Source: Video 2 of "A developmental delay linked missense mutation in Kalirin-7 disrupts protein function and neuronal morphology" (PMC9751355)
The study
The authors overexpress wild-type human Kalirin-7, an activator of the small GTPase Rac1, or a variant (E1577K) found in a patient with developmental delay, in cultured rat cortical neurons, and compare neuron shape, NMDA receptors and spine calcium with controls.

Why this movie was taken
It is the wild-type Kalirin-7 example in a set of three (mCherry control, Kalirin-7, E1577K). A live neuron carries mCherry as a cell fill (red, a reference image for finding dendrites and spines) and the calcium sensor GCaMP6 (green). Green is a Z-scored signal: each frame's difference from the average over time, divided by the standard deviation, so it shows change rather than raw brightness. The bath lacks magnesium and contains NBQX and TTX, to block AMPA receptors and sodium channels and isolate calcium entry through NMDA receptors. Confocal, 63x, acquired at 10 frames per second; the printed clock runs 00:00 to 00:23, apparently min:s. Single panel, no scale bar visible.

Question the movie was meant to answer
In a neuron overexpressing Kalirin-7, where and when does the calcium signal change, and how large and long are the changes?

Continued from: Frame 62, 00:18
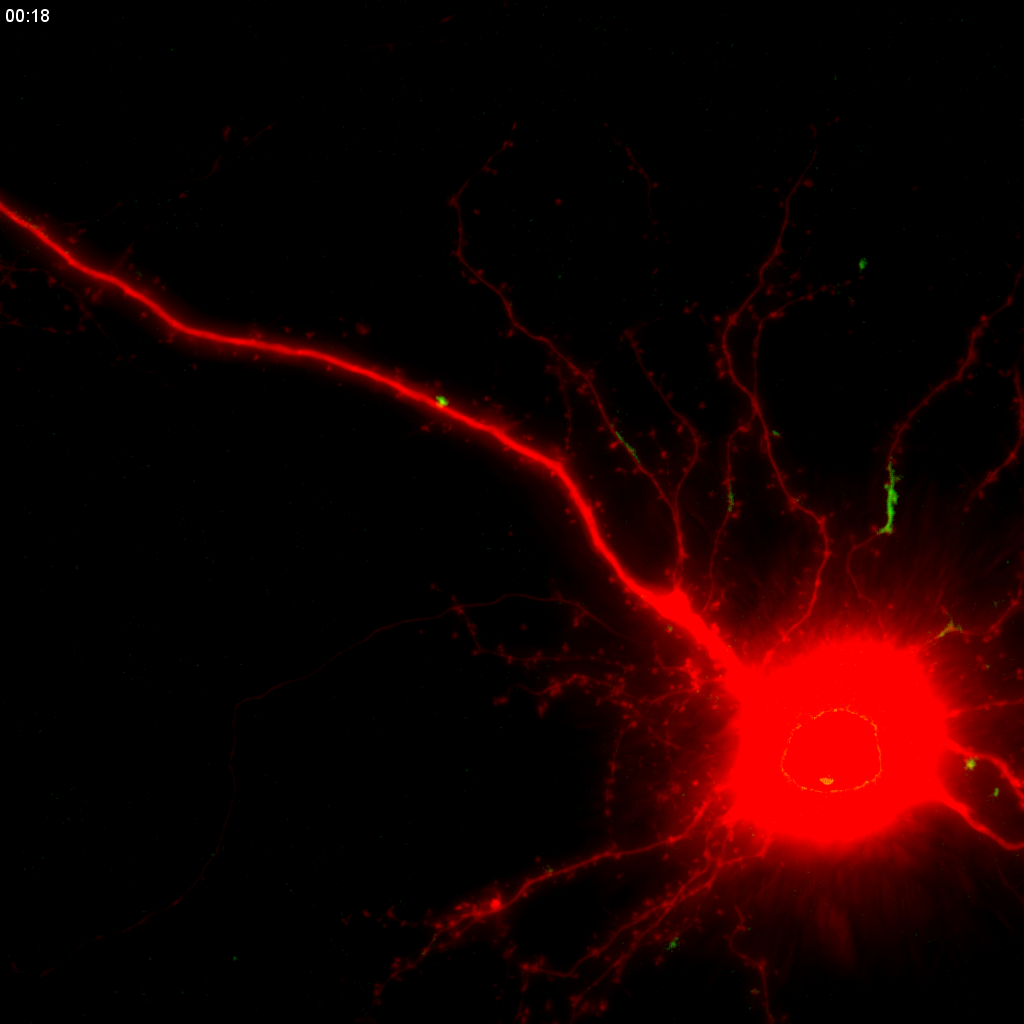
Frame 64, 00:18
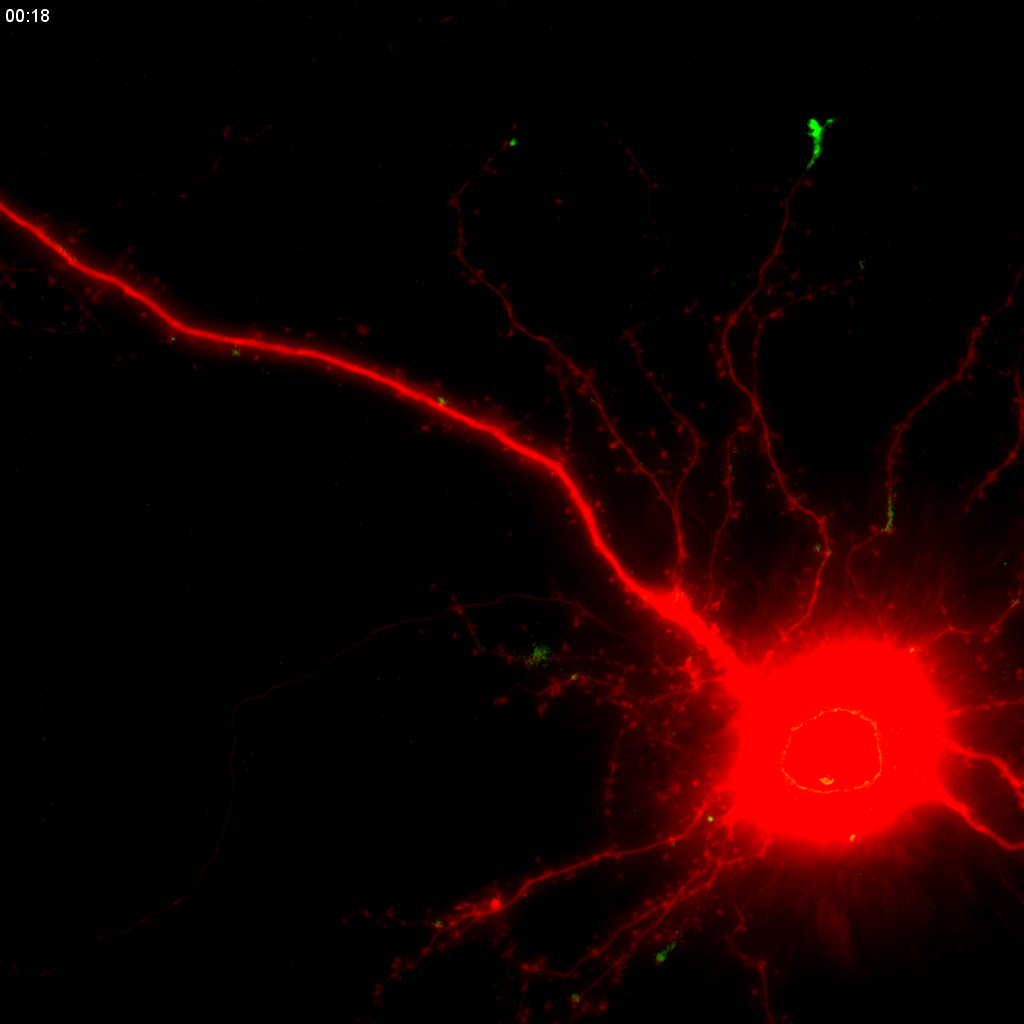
The neuron now takes up a large calcium load at the far tip of a thin dendrite while its earlier shaft event drains. GCaMP6 fills the tip and its small side protrusions abruptly, with no rise there moments earlier and the shaft toward the soma silent, so local NMDA receptor opening, perhaps at several synapses, is the likely source. The tip's small volume and closed end probably concentrate calcium, since it can diffuse away only toward the soma.

The older shaft segment empties from its outer end inward, leaving a weak remnant at its soma-side end. Calcium may have entered there, which would fit its earlier outward widening, though slower removal there could also explain it.

Elsewhere, the distal-branch spot brightens again before fading, the spine beside the apical trunk dims after a brief plateau, and a basal patch lengthens, then shrinks to its end farther from the soma. A diffuse patch appears among protrusions near the axon-like process. The soma still shows no general rise.

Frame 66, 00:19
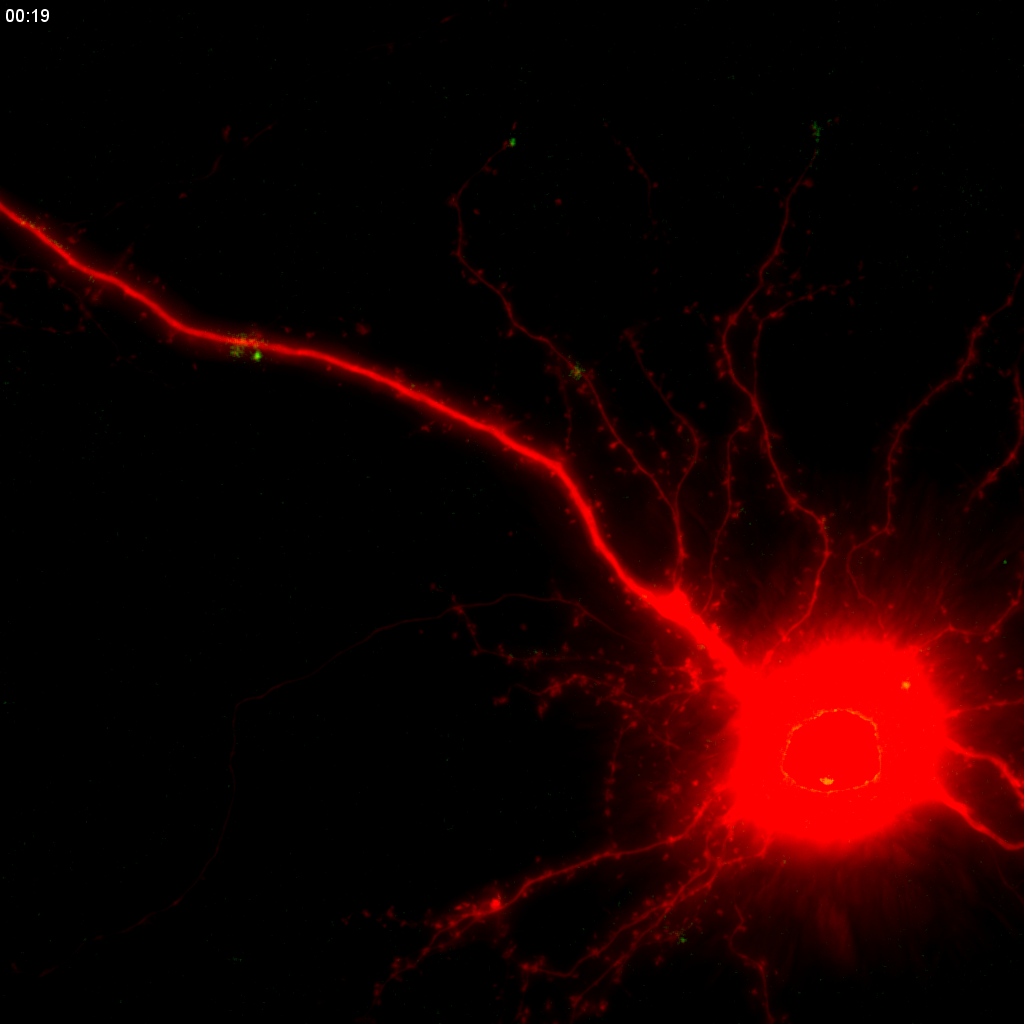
The dendrite's far tip empties its large calcium load in well under a second, so its closed end did not trap calcium for long. GCaMP6 stays strong at first, then drops to faint speckle in place, with no signal advancing toward the soma. That fits weakening entry followed by local buffering and extrusion, although calcium diffusing into the shaft could be too dilute to see. The remnant of the older shaft segment is gone too.

The distal apical trunk now shows a local rise: a patch spans the trunk beside a previously weak site, then shrinks as a compact neighbour, probably a spine, brightens on its soma side. Calcium may have entered the trunk, but spines above or below it would look similar.

A compact site near a bend in a thin dendrite lights and clears in between. The spot at the distal branch tip has gone, whereas one beside the tip of another thin dendrite holds a steady signal, longer than most compact sites. New signals appear on a thin dendrite above the apical trunk and over the soma, which still has no general rise.

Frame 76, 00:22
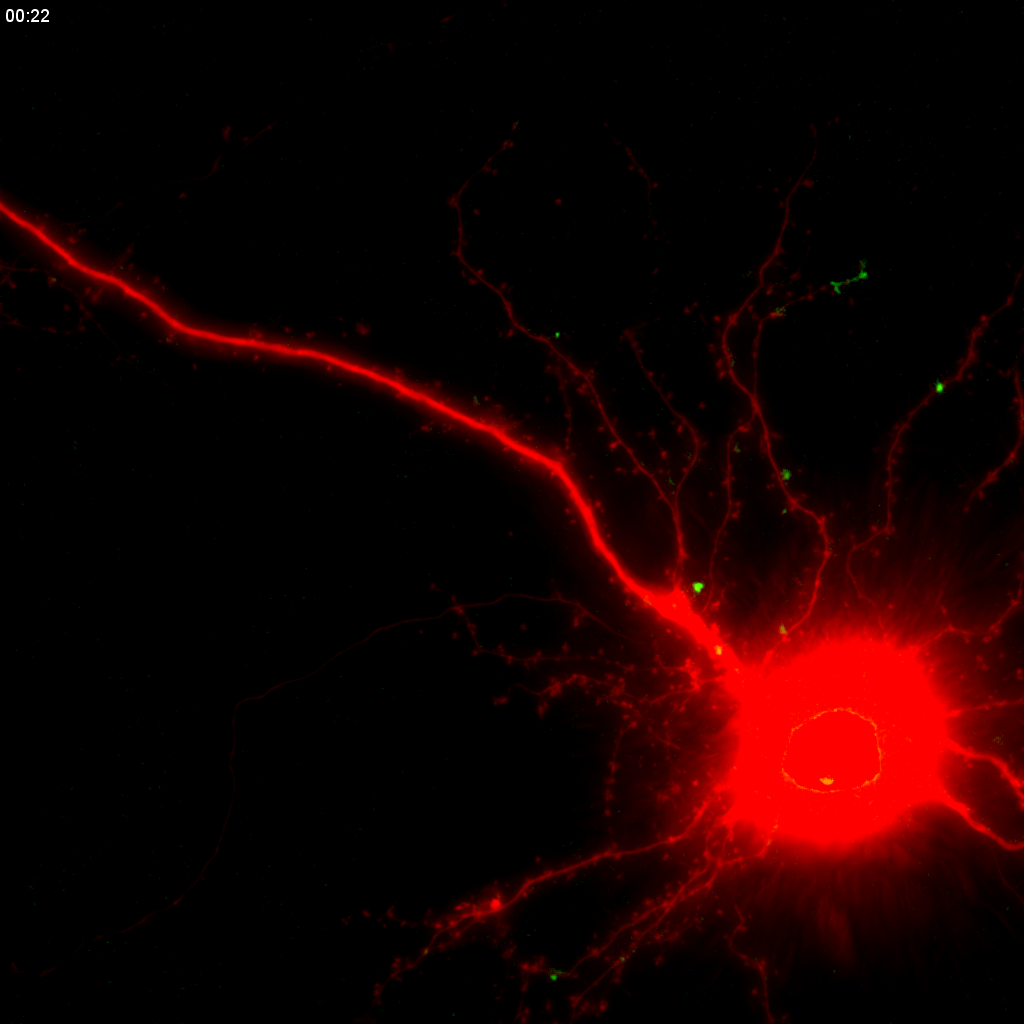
The neuron still takes up calcium in local, staggered events, and some dendrites are active again at or close to recently active sites. Beside the distal apical trunk, the trunk patch and its spine-like neighbour both faded, then the neighbour brightened again at 00:20 with only weak speckle on the trunk, so it probably received its own release; no signal moved along the trunk. From 00:19 into 00:20 short shaft stretches lit on two other dendrites and faded within about a second; one, on the side of the soma away from the apical trunk, had also lit at 00:09. Later in 00:20 another shaft filled near the soma, with its side protrusions, then cleared during 00:21.

Now GCaMP6 fills the outer part of a thin side branch. A compact site near that branch's base was brighter moments earlier, but the outer part already showed weak signal then and the stretch between was mostly dark. Two separate NMDA receptor entries are therefore likelier than a wave, though weak spread remains possible.

New compact sites beside the apical base and on a dendrite active at 00:20 are probably spines. The somatic spot has cleared without a general rise.

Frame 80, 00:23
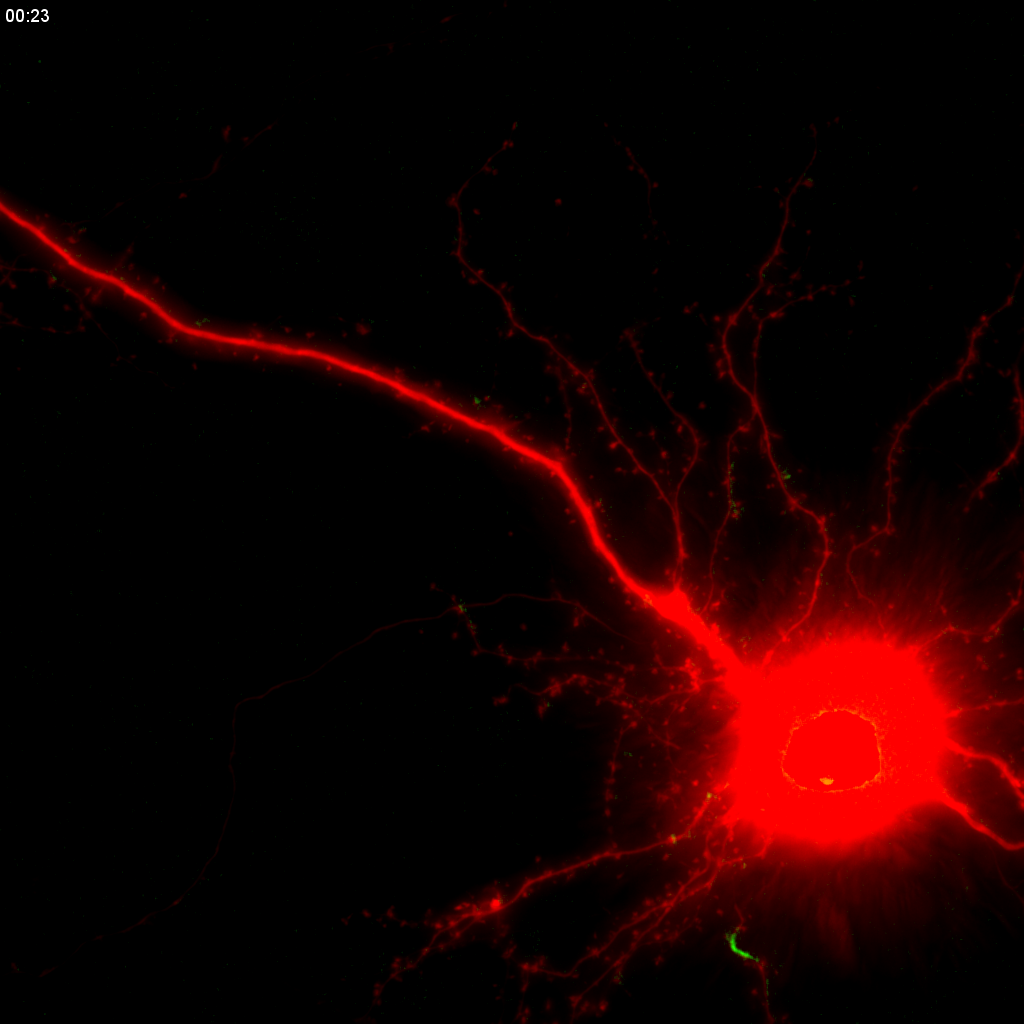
The neuron ends the movie as it began, with local, staggered calcium entries and no general somatic rise. The outer part of the side branch loses its GCaMP6 signal almost at once, down to faint speckle and then nothing, with no signal moving toward its base. The probable spines beside the apical base and on the far thin dendrite dim in place before going quiet, here slower than the shaft. A third site beside another dendrite holds longer, disappears, then returns weakly at 00:23, perhaps through repeated release onto the same NMDA receptors.

A basal dendrite now loads calcium into a short, curved shaft segment, the same stretch that calcium spread into at 00:05. This time the signal starts within the curve itself, weakly, then strengthens and lengthens there, which suggests continuing NMDA receptor entry or store release, although slow GCaMP6 binding could also delay the rise. Its decay is not seen. Whether excess Kalirin-7 alters the size or duration of these events still requires comparing many control and E1577K neurons.

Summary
The neuron receives calcium at many independent sites along its dendrites. With TTX and NBQX present and magnesium absent, spontaneous vesicle release probably opens NMDA receptors one synapse at a time; calcium is then buffered, pumped out and diluted locally. Early on, GCaMP6 mostly reports brief entries at compact, probably spine sites. From 00:05 larger events also fill short lengths of shaft: on a basal dendrite where the signal widened as its peak fell, beside a branch point at 00:06, in a branched segment that lasted more than a second from 00:08, at a junction loaded at 00:11 and again at 00:12, and on three distant dendrites near 00:15. The most extended event builds on one thin dendrite from 00:17 into 00:18, widens in both directions, then drains, leaving a soma-side remnant that is gone by 00:19. A distal tip fills strongly at 00:18 and empties within a second. A last basal segment is still loaded at 00:23. The soma shows only small local patches and no general rise, but an oval around its centre gives no readable signal, probably because the sensor image is saturated; the rim around it is the edge of that zone, not calcium. The mCherry picture is one still image, so the movie does not test whether dendrites or spines change shape.

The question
The movie answers this partly. Where and when are clear: calcium rises asynchronously at probable spines and short shaft segments throughout the recording, without involving the whole cell. Consecutive pictures are about 0.3 s apart. Of roughly 200 events above one display threshold, about three quarters were visible for one or two pictures, and only about 6% for more than a second, such as those at 00:08 to 00:09 and 00:17 to 00:18. Weaker tails are hidden, so true decays are longer. Size is answered only as extent, because Z-scoring hides absolute calcium amplitude and no scale bar is visible. The mCherry control neuron also shows both compact events and short shaft fills, and the E1577K neuron shows scattered local events too, so such events are not peculiar to excess Kalirin-7. The three movies show different cells, fields and scaling, so they cannot show whether Kalirin-7 changed event number, size or duration.

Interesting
1. The dendrite widened one shaft event at both ends while its centre strengthened (00:17 to 00:18), whereas the basal event at 00:05 widened as its peak fell. The first suggests a source that kept running, the second diffusion after a brief entry. I am fairly sure of the widening, unsure of the source: NMDA receptors at clustered synapses, voltage-gated calcium channels opened by local depolarization, or stores. Elsewhere, APV removed nearly all spontaneous spine events [PMC6541874], and blocking calcium-induced calcium release reduced such dendritic transients [PMC4534843]. APV, nifedipine and ryanodine tested on shaft events would separate these.

2. The neuron lit some sites repeatedly. The spine-like site beside the apical base lit at 00:00, 00:08 and 00:14, with another event right beside it at 00:02; a basal site lit at 00:06 and 00:12, and the stretch beside the branch point at 00:06 and 00:17. High release probability at those synapses is my guess; clusters of separate synapses would look the same. Longer recordings with labelled boutons would test it. Shaft patches did not clear reliably faster than compact sites: about a quarter of the signal remained after 0.3 s in the first and a third in the second, with broadly overlapping ranges. The movie therefore gives no firm sign that spine necks slow clearance.

3. Three distant dendrites lit together near 00:15, and a fourth began weakly in the same step. Shuffling the start times of the largest events gave four starts in one step in 0.7% or 6% of trials, depending on the size cutoff, and three peaks in one step in at least 13%. All events together start about as irregularly as random ones. I lean weakly toward chance over a shared influence on release that survives TTX; the same test across many neurons would decide.

